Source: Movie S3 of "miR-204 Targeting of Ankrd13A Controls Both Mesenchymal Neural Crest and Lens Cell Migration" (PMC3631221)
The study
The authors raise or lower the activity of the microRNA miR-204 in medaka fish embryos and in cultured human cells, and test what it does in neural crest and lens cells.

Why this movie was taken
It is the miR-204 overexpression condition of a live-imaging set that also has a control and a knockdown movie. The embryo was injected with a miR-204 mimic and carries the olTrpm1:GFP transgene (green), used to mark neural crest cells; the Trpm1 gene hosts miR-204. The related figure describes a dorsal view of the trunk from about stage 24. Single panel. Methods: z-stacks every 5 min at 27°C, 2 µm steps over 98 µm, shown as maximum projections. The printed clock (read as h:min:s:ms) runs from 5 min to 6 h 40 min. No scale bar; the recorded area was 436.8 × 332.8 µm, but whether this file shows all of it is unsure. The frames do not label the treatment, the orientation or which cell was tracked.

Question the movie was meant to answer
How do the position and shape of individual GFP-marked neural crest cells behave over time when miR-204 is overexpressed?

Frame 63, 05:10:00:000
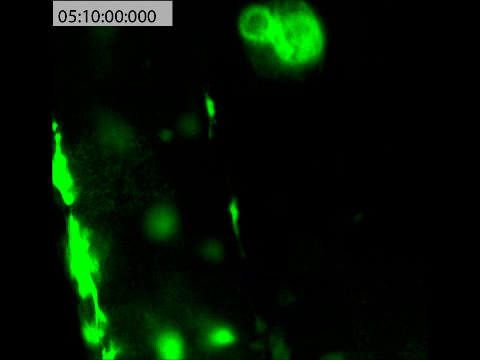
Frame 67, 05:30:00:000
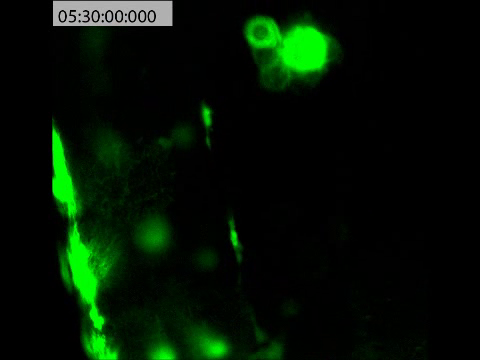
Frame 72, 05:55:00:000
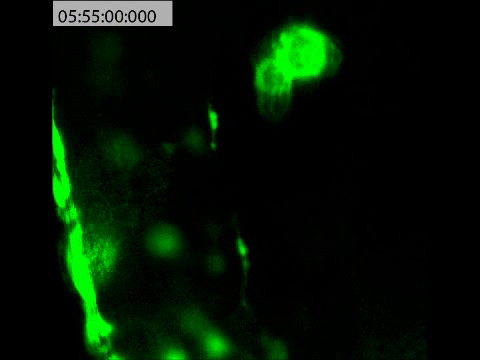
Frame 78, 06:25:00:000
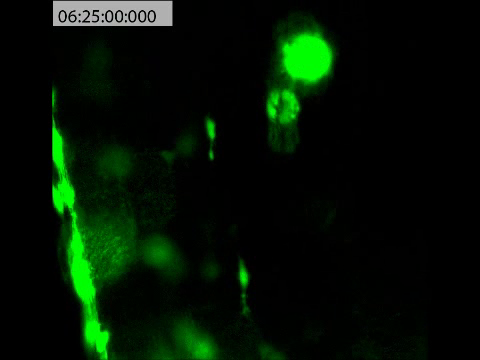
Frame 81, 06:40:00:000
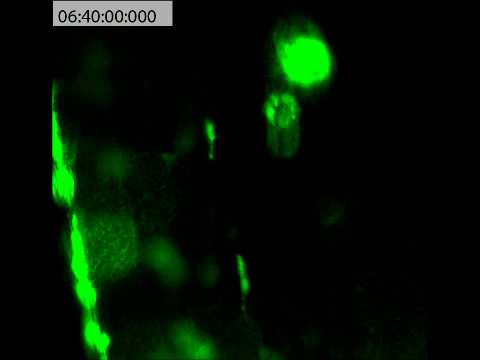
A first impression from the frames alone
A textured sheet opens beside the dense file during a field jump but stays after the field jumps back. Seen: by 5:25-5:30 a fan of fine GFP-positive texture appears beside the lower block as the scattered cells step toward the file. By 5:55 the scattered cells step back, yet the patch remains. It then broadens into a wide, dim, fairly sharply edged domain by 6:25-6:40, while the adjacent bright block looks thinner. Inference: if a simple reversible tilt had exposed the patch, it should have shrunk again at 5:55, so the notes' tilt explanation is incomplete. A crest or pigment-lineage cell may be flattening and spreading, or a flat surface cell may be turning face-on. The notes record the patch but not that it survives the reversal.

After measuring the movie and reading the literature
Glowing patch opens, partly by embryo rocking
Late in this one fish-embryo movie a textured glowing patch opens at the embryo's bright edge; it widens and narrows at all four sudden shifts of the embryo, as a flat surface cell rocking into view would, but most of its lasting growth comes slowly between those shifts and its cause was not tested.

Two tests would settle this finding and cannot be run: following the cell in depth, and measuring its surface area. What follows is one patch in one embryo, seen only in projection.

The bright line at the left follows the embryo's silhouette. From about 5:00 a textured patch opens inward from its lower block and ends as a dim polygon beside a thinner block. It survives the step back at 5:55, as the first reader said. But the reader's premise, that it failed to shrink then, is wrong: it narrowed from 39 to 31 px. A second excursion at 6:20-6:25 narrows it from 34 to 27 px and widens it to 37. In 4 of 4 sudden shifts the patch widens when hazy cells move towards the line and narrows when they move away. Four other levels along the line do not show this pattern. Structures shift by unequal amounts, as expected for rotation (inference). The result holds at the three lower brightness cut-offs and weakens at two higher ones, to 3 of 4 and 2 of 4.

These steps nearly cancel. They add only +3 px; the other intervals add +28 px, and there patch width does not follow the embryo's position. The patch grew from 28 to 39 px while my tilt index was flat, and was 11 px wider after the first excursion at the same lateral position. So rocking explains the jumps, not by itself the lasting growth. Here the reader's doubt stands.

Slow roll remains my favoured cause of the lasting part, at about 60%. A similar patch on the upper block closes, partly reopens and closes again, the embryo kept drifting, and like sheets lie next door. Against it, the upper patch's largest closure came with small shifts of the wrong sign. Real flattening of a cell keeps about 30%. That the cell belongs to the skin is inferred from its shape; flat, polygonal, textured surface cells are known in zebrafish, and medaka embryos can move despite common anaesthetics.

The knockdown movie has a similar sheet, but without measurable coupling to shifts; the control field has no comparable line. No effect of miR-204 can be claimed. The paper pictures the open patch, unlabelled, in Figure 1F and measures only speed and protrusion length. I score it as mainly a viewing-angle effect of low interest, with its slow component unresolved.

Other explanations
1. True flattening or spreading of a GFP-positive crest/pigment-lineage or surface cell for the slow part: about 30%. For: slow creep at flat tilt index, +28 px outside jumps, thinning block. Against: polygonal junction-like edge against similar sheets; the upper patch goes the other way. Neither rules it out.
2. GFP rise in a cell already face-on: about 5%. Against: narrowing at f72 and f77; saturated core shrinks.
3. Focus, display or threshold effect: about 5%. For: the edge measure is threshold dependent. Against: texture resolved and, in quiet intervals, mostly matched at 0.8-0.9; patch seen directly at several gains.

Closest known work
PMC4309568 (opened): zebrafish superficial epithelial cells are usually polygonal and flat with a labyrinth-like texture of actin ridges. Same: flat polygonal textured look. Differs: species, actin probe; our texture is not shown to be ridges.
PMC6405165 (opened): medaka embryos in tricaine or etomidate still move strongly; only alpha-bungarotoxin blocked movement. Same: embryo movement during time-lapse. Differs: dechorionated at stage 28, no cell turning face-on.
PMC10336567 (not opened; opening only): immobilises medaka to view protrusions.
Left as new: only the unexplained slow widening of one patch. No paper found on it.

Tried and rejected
Mesh matching across jumps: scores 0.3-0.57, not usable. Neighbouring-sheet edge: estimators disagreed, -0.54 and +0.23. Early patch versus shift: -0.48 with the hazy cell, -0.16 (n.s.) with the spindle. Patch versus hazy-up-minus-spindle index: area -0.34 (n.s.), width -0.56. Correlation without the jumps: none. Higher edge levels weaken the jump result, 3 of 4 and 2 of 4. S2 coupling: none. Total GFP: limited by saturation. Frames 1-2 near-identical, irrelevant.

